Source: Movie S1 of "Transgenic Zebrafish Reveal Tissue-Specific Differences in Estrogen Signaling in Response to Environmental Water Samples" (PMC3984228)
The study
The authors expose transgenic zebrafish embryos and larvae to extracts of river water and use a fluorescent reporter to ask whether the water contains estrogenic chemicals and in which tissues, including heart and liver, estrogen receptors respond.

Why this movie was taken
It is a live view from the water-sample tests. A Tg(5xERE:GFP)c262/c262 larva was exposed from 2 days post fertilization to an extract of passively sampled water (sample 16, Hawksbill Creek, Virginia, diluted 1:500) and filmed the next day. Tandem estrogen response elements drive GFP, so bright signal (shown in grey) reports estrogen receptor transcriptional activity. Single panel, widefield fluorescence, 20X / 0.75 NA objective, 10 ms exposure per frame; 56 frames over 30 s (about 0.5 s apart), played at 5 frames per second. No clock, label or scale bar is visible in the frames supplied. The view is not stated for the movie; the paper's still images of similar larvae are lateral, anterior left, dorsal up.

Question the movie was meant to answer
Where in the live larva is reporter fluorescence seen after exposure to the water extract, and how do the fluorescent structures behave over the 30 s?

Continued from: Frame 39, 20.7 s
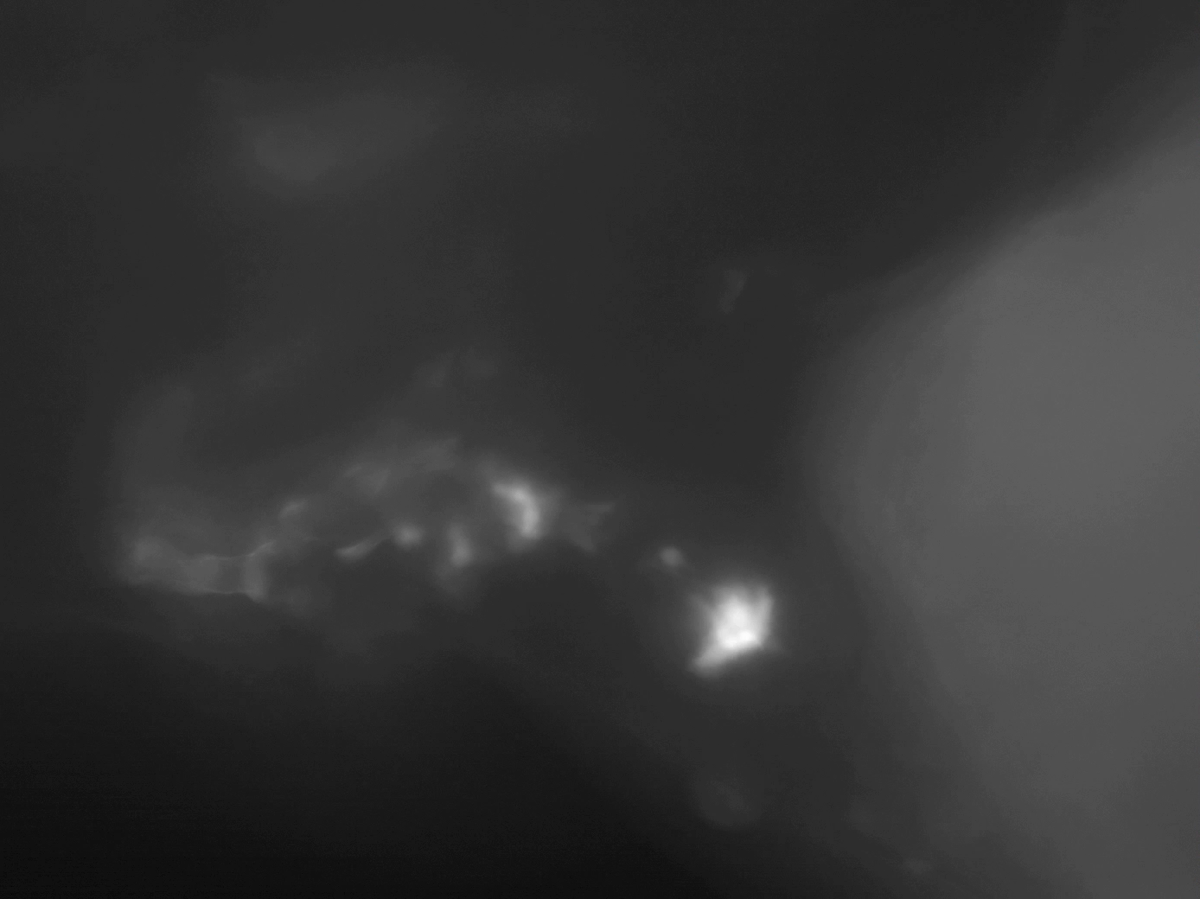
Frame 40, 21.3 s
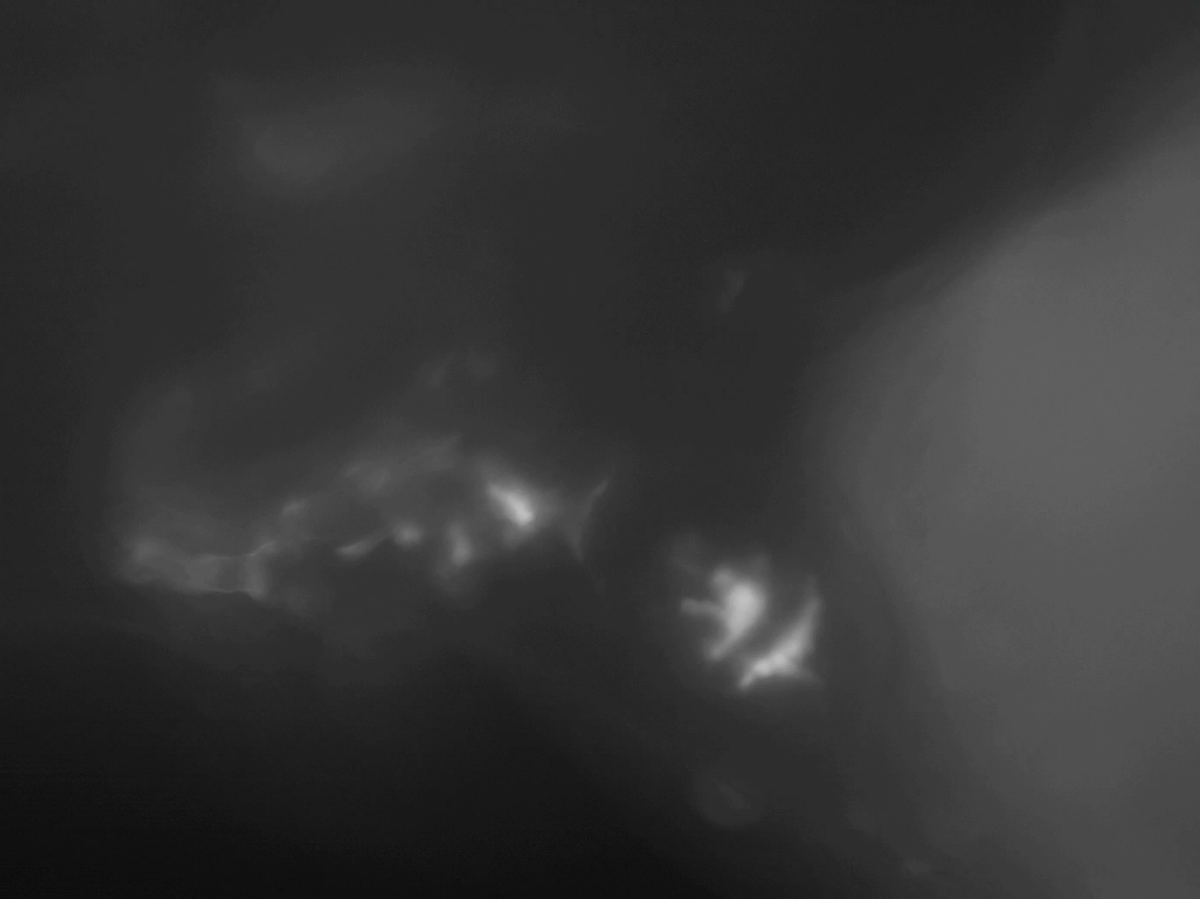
The ventricle is probably filling again, with blood free to enter through the open atrioventricular canal. The two estrogen-responsive groups are separated by an unbroken gap that widens dorsally. The outflow-side cells remain near the shut cluster's place, while the yolk-side cells swing away and make most of the opening. At 20.7 s those yolk-side cells already showed as a straight rim on the shut cluster, so their thin, bowed shape is probably partly lasting leaflet or canal-wall form, with inflow adding some bend.

The pose resembles 18.5 s, so the drift in timing is small: the rhythm has slipped slightly, not broken down. The wall spot is haze again and lies about a tenth farther from the presumed outflow cell's anchored front end. That cell has straightened, and the fan spans roughly twice its former width, consistent with a relaxed, lengthening chamber. The dimmer peak fits cells separating, not lost GFP, and the forward head cells stay still.

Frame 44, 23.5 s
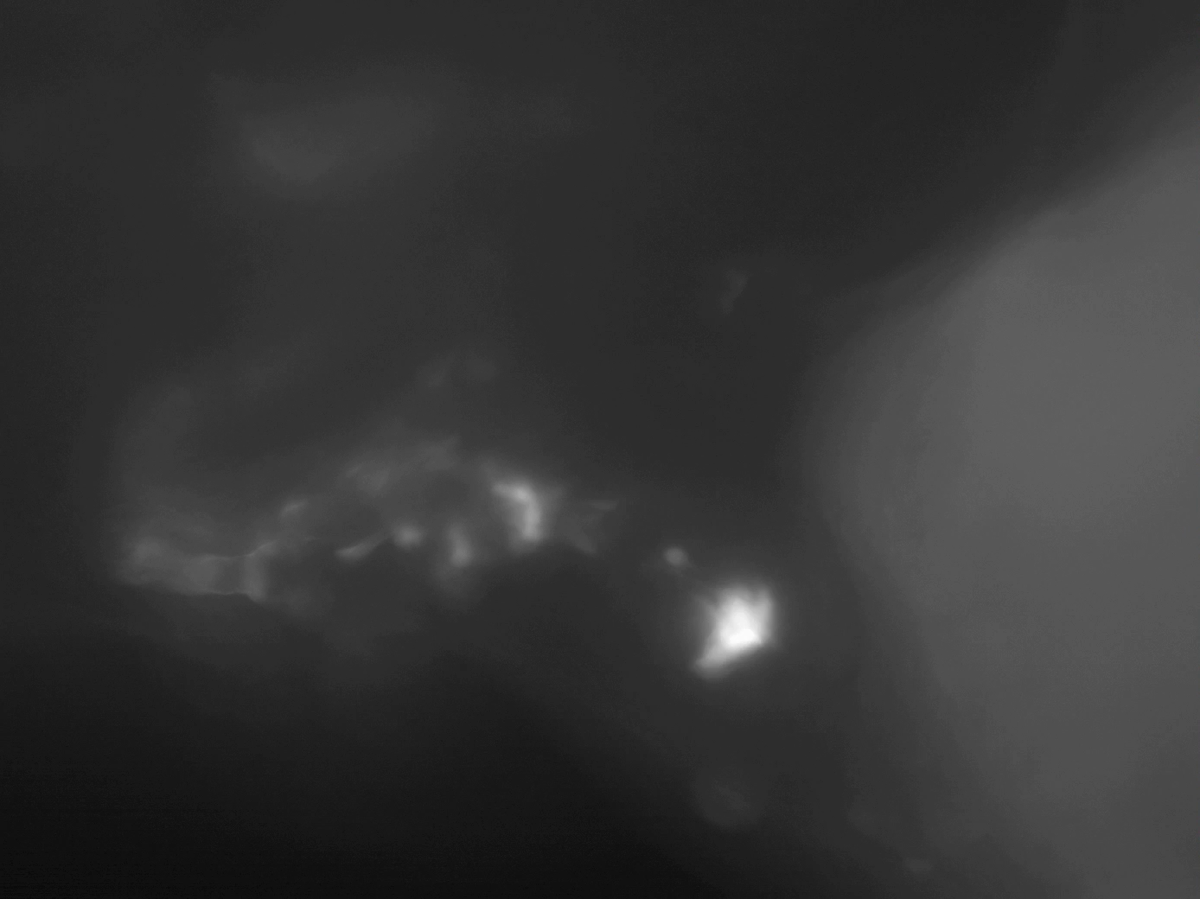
The heart keeps pumping, and its estrogen-responsive valve cells are shut again, probably in mid-contraction: they form one compact cluster, the presumed outflow cell is hooked and the round wall spot is sharp.

The most informative pose comes at 22.4 s, when a narrow slit separates the two groups while the wall spot lies close to its most headward place and the outflow cell has partly straightened. Sorted by position, 21.8, 23.5 and 22.4 s show the shut valve and spot shifting headward, then the slit. In my proposed order, the inlet would be just opening as the ventricle begins to relax, before it re-expands. Reversed order would make this late closure, and tilt could also expose a slit.

At 19.6 s, one 2.7 s cycle earlier, this pose was still shut, so the lag did not grow over that cycle. It has not closed either: before 17 s the same sample caught a widely open valve. Beats are therefore still about a tenth of a beat behind the early rhythm, with small fluctuations. The forward head cells stay still.

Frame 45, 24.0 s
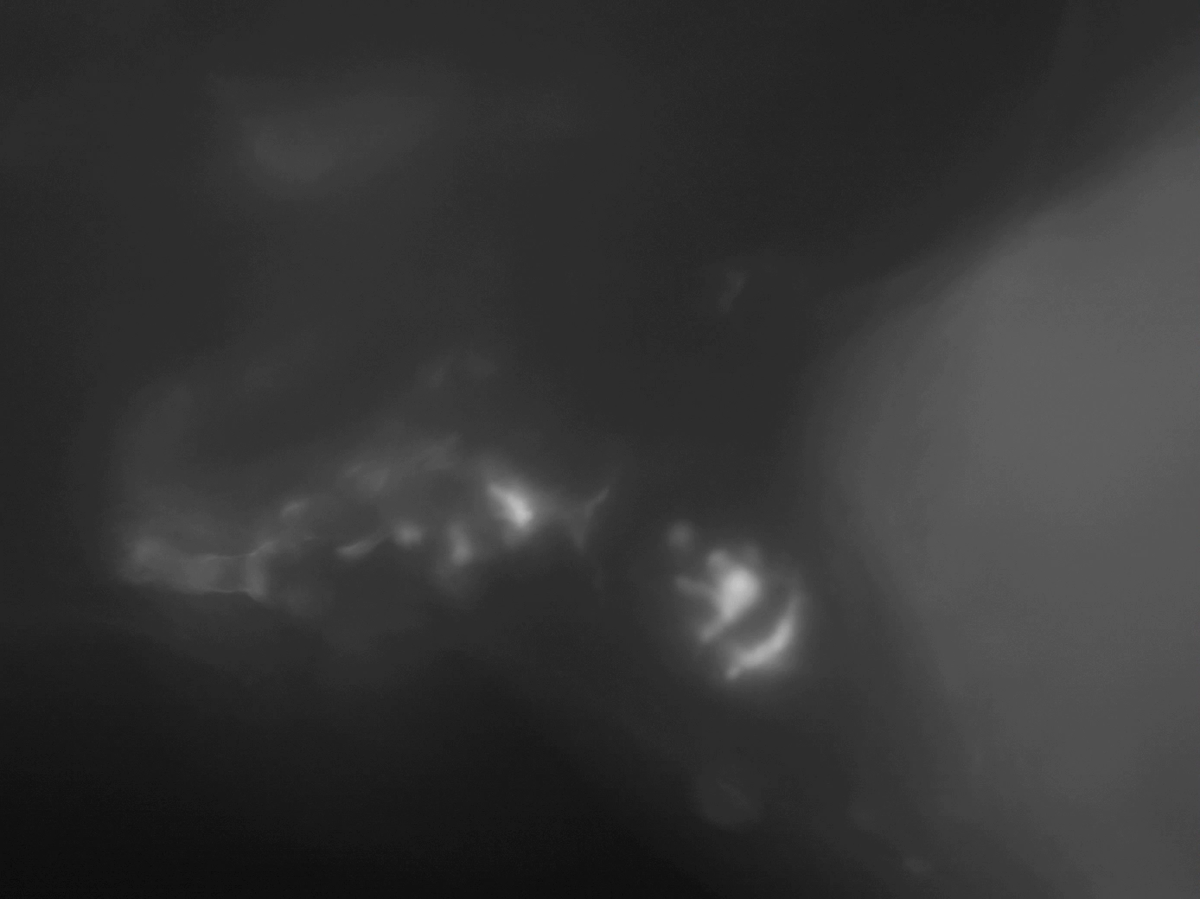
The ventricle is probably in early to mid filling, with its inlet wide open. The two estrogen-responsive groups are parted by an unbroken gap, the yolk-side cells forming a thin, bowed arc. The presumed outflow cell has straightened and its fan is splayed again, as expected if ejection has ended. This is the open pose nearer the outflow, last seen at 16.9 s, whereas one 2.7 s cycle earlier, at 21.3 s, the sample caught later filling. In my proposed order, the beat has fallen further behind its early rhythm.

Both groups now lie away from where the cluster was shut: the outflow-side cells are shifted dorsally and the yolk-side arc yolkward and ventrally, by similar distances. My claim that the yolk-side cells make most of the opening therefore does not hold for every open pose. The round wall spot also shifts dorsally, about two-thirds as far as the outflow-side cells, so whole-heart movement explains part of their shift. Its distance from the anchored front of the outflow cell barely changes, unlike at 21.3 s, suggesting a chamber that has not yet lengthened much.

The outflow-side cells again show separate headward projections, including a slender straight one, which fit tethering extensions but could be neighbouring cells. The forward head cells stay still.

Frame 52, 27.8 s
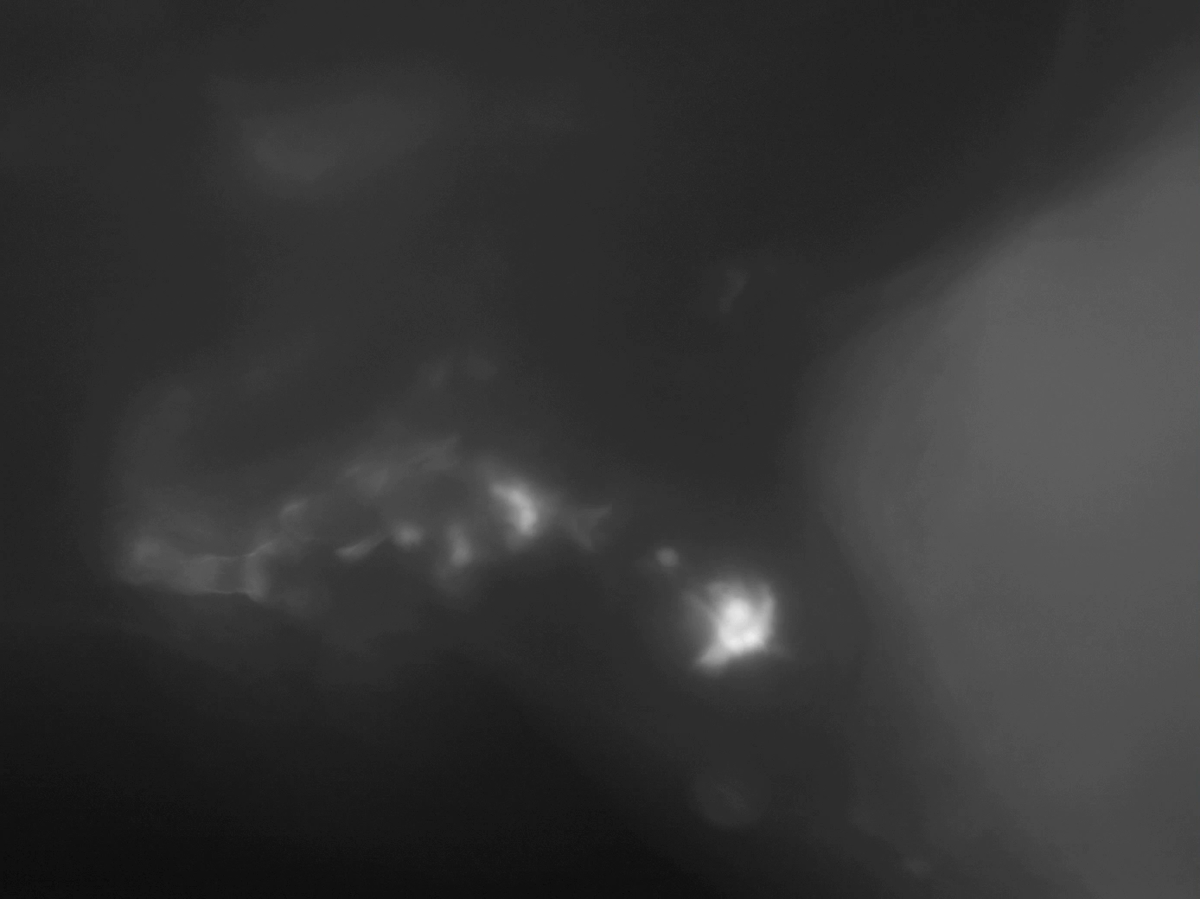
The larva's heart is still pumping regularly, and the ventricle is probably late in contraction with its inlet shut. Valve, wall spot and outflow cell have returned to nearly the same poses 2.7 s apart: the open inlet of 24.0 s at 26.7 s, the loosely shut valve of 24.5 s at 27.3 s, and the 25.1 s pose now. The series has not returned to its early alignment, however: samples that caught an open valve before 17 s now catch it shut. In my proposed order, the lag seen from 18.0 s has grown to about a fifth to a quarter of a beat, as a heart slowed by roughly 1% would produce, although uneven frame timing could look the same.

The two estrogen-responsive groups touch ventrally, yet a shallow dorsal notch still sets off the yolk-side rim. At 26.2 s, probably mid-contraction, that notch was filled. In my proposed order, the dorsal side closes last and loosens first, leading to the 22.4 s slit. A notch this late weakens my reading of it as simply unfinished closure; leaflet shape or tilt could also produce it.

The wall spot is sharp and the outflow cell partly straightened, as expected when ejection is ending. The forward head cells stay still, and no new tissue gains GFP.

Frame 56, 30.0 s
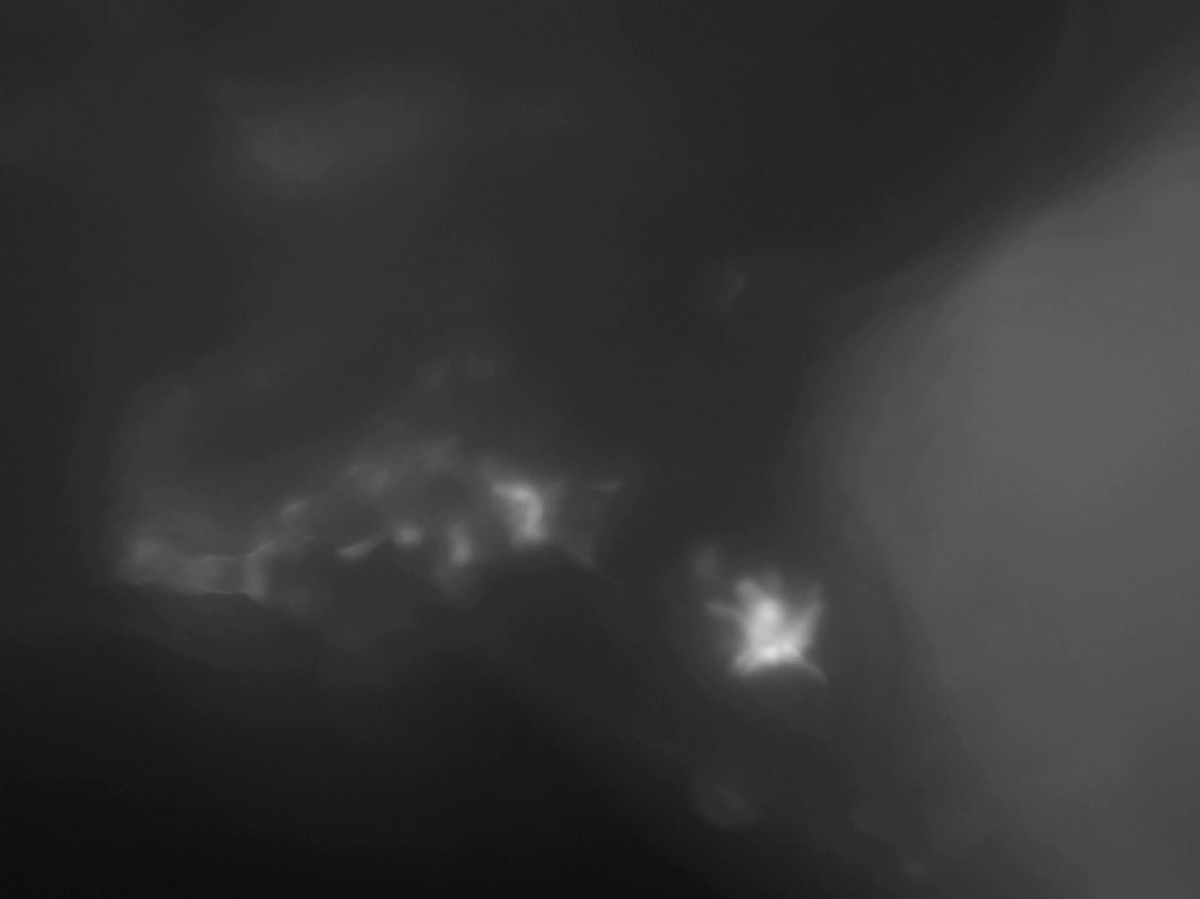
The ventricle is probably just starting to contract from a nearly full state, its inlet valve only loosely shut. The two estrogen-responsive groups were fully parted at 28.4 s, compact at 28.9 s and parted again at 29.5 s; now they touch ventrally around a dorsal wedge, as at 27.3 s. The poses therefore still recur about every 2.7 s at the end, but in my proposed order they come about a quarter of a beat later than the rhythm of the first 16 s would predict.

Compared with 27.8 s, valve and wall spot have moved yolkward together, and the hazy spot lies about a fifth farther from the outflow cell's anchored front, as expected of a longer, fuller chamber. The outflow cell is strongly hooked while its fan stays broad, perhaps because the outlet opens before much shortening. A thin, curved process again reaches yolkward, possibly along the canal wall.

Over 30 s, GFP stays restricted to the presumed valve, outlet, wall spot and still ventral head cells, so the changes report motion. Without a valve marker or untreated larva, valve identity, stroke order and the extract's contribution remain inferred.

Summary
The larva's cells respond to estrogenic chemicals only where they carry estrogen receptor, which then drives GFP from the response elements. Because GFP builds up over hours, its pattern records earlier signaling, and its changes over 30 s report motion. From 0.0 s the strongest reporter marks a compact cluster where the heart should lie. By 2.2 s it proves to be two cell groups that part and meet, probably atrioventricular valve leaflets or canal cells. They are apart at 10.4 s, pressed together at 16.4 and 20.7 s, and touching around a dorsal wedge at 30.0 s.

A presumed outflow-tract cell hooks and straightens in coordination with them, and a weak round spot, probably in the heart wall, shifts too. The poses recur about every 2.7 s. The repeat is steady until about 16 s, then lags progressively, reaching about a quarter of a beat by 30.0 s. In the proposed order, that is a slowing of roughly 1%, unless frame timing varied. Sampling skips beats, so contraction followed by filling, at about 2.6 beats per second, is inferred.

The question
The movie answers partly. It shows clearly that reporter fluorescence is restricted: brightest in two moving cell groups in the heart region, weaker in the presumed outlet and wall spot, and patchy in ventral head cells that stay still. The diffuse yolk glow is probably autofluorescence, and I could not identify liver signal. The groups repeatedly separate (10.4 s) and meet (16.4, 20.7 s), as valve leaflets would, while the pattern gains no new tissue from 0.0 to 30.0 s. Other work supports the valve reading: in this reporter line, estradiol lights up the heart valves at 3 days, and larvae lacking the receptor Esr1 lose that signal (PMC5669493). In this larva valve identity remains strongly suggested, without a marker or visible blood flow. Without an untreated larva, the extract's contribution cannot be judged; in a different estrogen reporter line, some unexposed 4-day larvae show weak heart GFP (PMC3404660).

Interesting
1. The presumed valve cells carry headward projections when open (10.4 s) and loosely shut (30.0 s), hidden when compact (16.4 s). They could anchor leaflets or be neighbouring cells. Canal cells are known to send protrusions into the cardiac jelly about a day earlier (PMC8794269), but whether these are related is unknown. Confidence that they persist is moderate; their function is a guess. Fast light-sheet imaging with endothelial and membrane markers would test this.

2. The groups touch ventrally while a dorsal wedge remains (30.0 s; also 17.5, 20.2 and 27.3 s). Closure may start ventrally and loosen dorsally. Confidence is low, because leaflet shape or tilt could look the same. Imaging at 100 or more frames per second, in several planes with labelled blood cells, would order the events.

3. Reporter activity is uneven within the heart: strong at the presumed valve, weaker at the outlet and wall spot, and undetected in most other wall tissue. Receptor distribution is a likely cause, since esr1 is expressed in embryonic heart valves and is needed there for the estradiol response (PMC5669493); the movie itself cannot show it, and chemical access could contribute. Confidence in the pattern is high, in its cause moderate. Exposing esr1 mutants, untreated siblings and estradiol-treated siblings alongside this extract would test it.

